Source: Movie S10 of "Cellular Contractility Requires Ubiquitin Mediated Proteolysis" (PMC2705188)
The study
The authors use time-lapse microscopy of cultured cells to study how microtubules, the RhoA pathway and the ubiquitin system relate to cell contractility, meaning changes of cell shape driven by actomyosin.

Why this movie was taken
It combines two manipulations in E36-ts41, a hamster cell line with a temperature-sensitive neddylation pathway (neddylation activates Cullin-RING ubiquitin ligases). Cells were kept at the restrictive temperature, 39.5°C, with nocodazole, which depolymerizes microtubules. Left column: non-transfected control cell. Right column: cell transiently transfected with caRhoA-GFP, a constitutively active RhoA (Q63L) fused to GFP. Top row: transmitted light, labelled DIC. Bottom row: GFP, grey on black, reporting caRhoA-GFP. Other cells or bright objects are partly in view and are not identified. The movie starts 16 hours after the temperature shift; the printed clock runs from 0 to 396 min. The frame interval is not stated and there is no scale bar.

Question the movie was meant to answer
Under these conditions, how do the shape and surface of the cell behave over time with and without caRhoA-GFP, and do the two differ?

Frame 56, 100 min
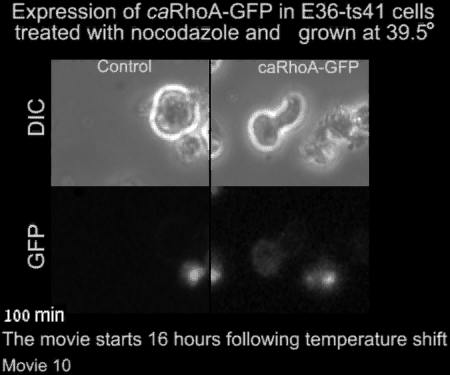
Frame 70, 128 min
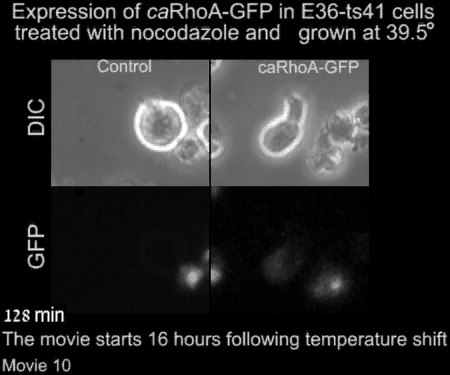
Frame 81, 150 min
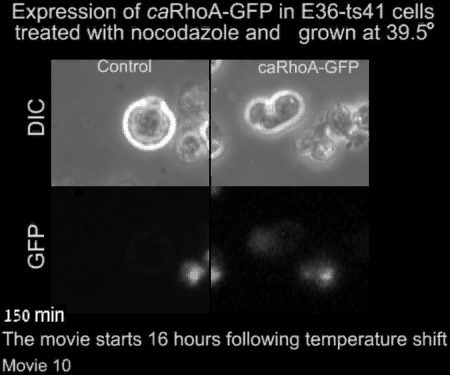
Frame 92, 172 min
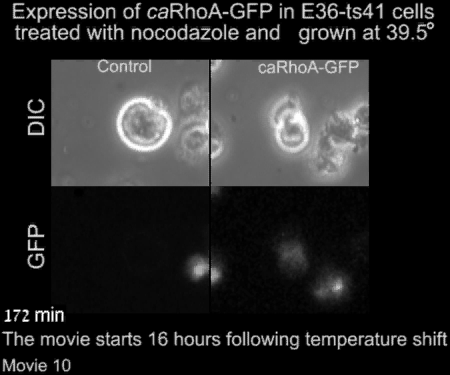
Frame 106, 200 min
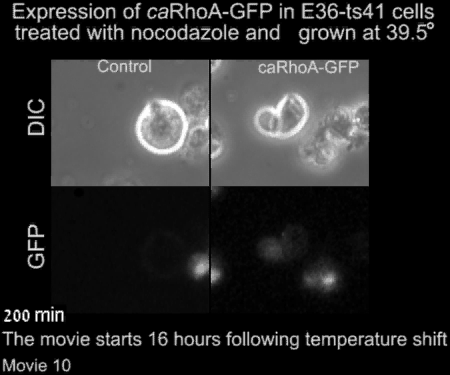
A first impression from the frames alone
A cell carrying RhoA that should stay on contracts in reversible, irregular cycles instead of locking into one contracted state. Seen: from about 76 min the cell makes dumbbells, one-sided folds, three-lobed forms, a broadly fused body (124 and 386 min) and near-spheres with a thin arm. Many transitions take 2-8 min, and no period holds. Established: RhoA Q63L cannot hydrolyse its GTP. Inference: local on/off timing must then come from downstream (myosin, actin turnover, pressure, cortex rupture and repair) or from endogenous RhoA and its regulators. The control stays one body under the same drug and temperature, so active RhoA may permit oscillation while another process sets its timing.

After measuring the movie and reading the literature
Cell with locked-on RhoA keeps changing shape
One cell (of one filmed) given an always-on form of the contraction switch RhoA did not clench into one fixed shape but squeezed, folded and re-rounded irregularly for more than five hours, while one untreated cell stayed round; what sets the timing was not tested.

The claim needs tests that this material cannot supply: a GFP-only cell, endogenous RhoA removed, ROCK inhibited in a caRhoA cell, z-stacks, and imaging of RhoA-GTP and myosin. So what sets the timing cannot be told.

What is seen, in 1 of 1 caRhoA-GFP cell, is real. It is round for about 70 minutes, buds, then passes through dumbbells, one-sided folds, three-lobed forms and, twice, a sphere with a thin arm. Images 2 min apart match at 0.93 early and 0.67-0.68 later after in-plane registration; the one control stays near 0.94-0.95. Debris in the patch, imperfect centring and focus exaggerate this drop, and silhouette solidity changes little, so the frame-by-frame view carries the case. Rolling contributes, but a sphere with a thin arm followed minutes later by a near-equal dumbbell is not one rigid object.

'Reversible and irregular' is fair. 'Cycles' is not, since no ordered sequence repeats. 'No period' is weak: no spectral peak exceeds noise, but frames are 2 min apart and reviewed contraction periods are 60-200 s.

That caRhoA restores contraction is the paper's own conclusion. Here it rests on one cell per arm, and untransfected E36-ts41 cells are reported to contract for 10-14.5 h before stopping. The quiet first hour with GFP visible, and a later rise in GFP of about 50%, suggest a dose threshold or a second trigger.

The first reader offered downstream timing or endogenous RhoA. Both remain open. The surprise is small: a locked switch raises drive, but a turning-over, pressurised cortex can furrow and relax anyway. Similar lobing occurs without caRhoA in 3 of 3 other movies, which counts against a special effect. I favour mechanics or turnover (about 0.55) over endogenous RhoA patterning (about 0.3).

The paper reports many hours of contraction and Fig. 9 shows the folded and three-lobed forms; the parts read do not ask why locked RhoA stays dynamic. The nearest opened test, in attached fly epithelium, found that constitutive Rok or Rho1 disrupts pulsing while extra wild-type Rho1 gives two-state cycling. What is left is one contrasting cell. The decisive experiment is caRhoA with endogenous RhoA removed, filmed every few seconds with myosin and a RhoA-GTP sensor.

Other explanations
1) Endogenous RhoA cycling (Ect2, GEF-H1, GAPs) patterns contraction over a caRhoA background. For: dim GFP, intact endogenous RhoA, Ect2 needed for nocodazole contractions. Against: endogenous drive alone did not deform the control (1 cell). About 0.3.
2) Rolling of a fixed dumbbell plus focus change. For: second halos in 119-156, drifting cell, modest solidity change. Against: lobe number and relative size change; a sphere with a thin arm and a near-equal dumbbell cannot be one rigid body. About 0.05 as the main account, though out-of-plane rolling surely contributes.
3) Something else about this cell (cell-cycle stage, smaller size, residual neddylation, dying cell). For: n = 1 per arm; no GFP-only control; legends say untransfected ts41 cells contract 10-14.5 h before stopping. Against: filming began at 16 h and the cell was still active at 396 min. About 0.1 as the main account.
Separate point, on 'no period' only: aliasing. Reviewed contraction periods are 60-200 s, below the 4-min limit. About 0.4.

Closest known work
Nearest, opened: PMC7132776 (passages), Drosophila larval epithelial cells. Constitutively active Rok gave cells without pulsing, Rho1-CA resembled Rok-CAT with blebbing, and extra WILD-TYPE Rho1 made cells cycle between two actin states. Same: excess Rho drive alters contractile dynamics. Differs: attached epithelium, apical pulses rather than whole-cell lobing. Left as new: only that one detached hamster cell, with nocodazole at the restrictive temperature, kept remodelling under caRhoA.
PMC2705188 (opened): same cell and result; does not discuss the GTP-lock question in the parts read.
PMC10659369 (opened, a check, passages): injected constitutively active RhoA does not give waves in fly mesoderm (citing Mason et al. 2016, not opened).
PMC8982894 (opened, a check, passages): contraction periods of 60-200 s; no caRhoA passage seen.
PMC5865161, PMC4759631, PMC13646499 (abstracts only): oscillators through ROCK/myosin phosphatase, or RhoA feedback.
From memory, not found or opened: Paluch 2005, shape oscillations of cells and fragments; Pletjushkina 2001, microtubule-free spreading cells. Leads only.

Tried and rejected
Phase-halo outlines leaked into neighbouring debris: outline numbers not used, though a check used their centres (limit stated). First GFP watershed misassigned lobes: dropped. GFP solidity: small change, reported as weak. Periodicity: no peak above AR(1) noise, no positive control. The word 'cycles' rejected: no repeated ordered sequence. Tempo comparison with S9 rejected: decoded frames are about 12 min apart. A guessed id for an older oscillation paper was not in the collection.

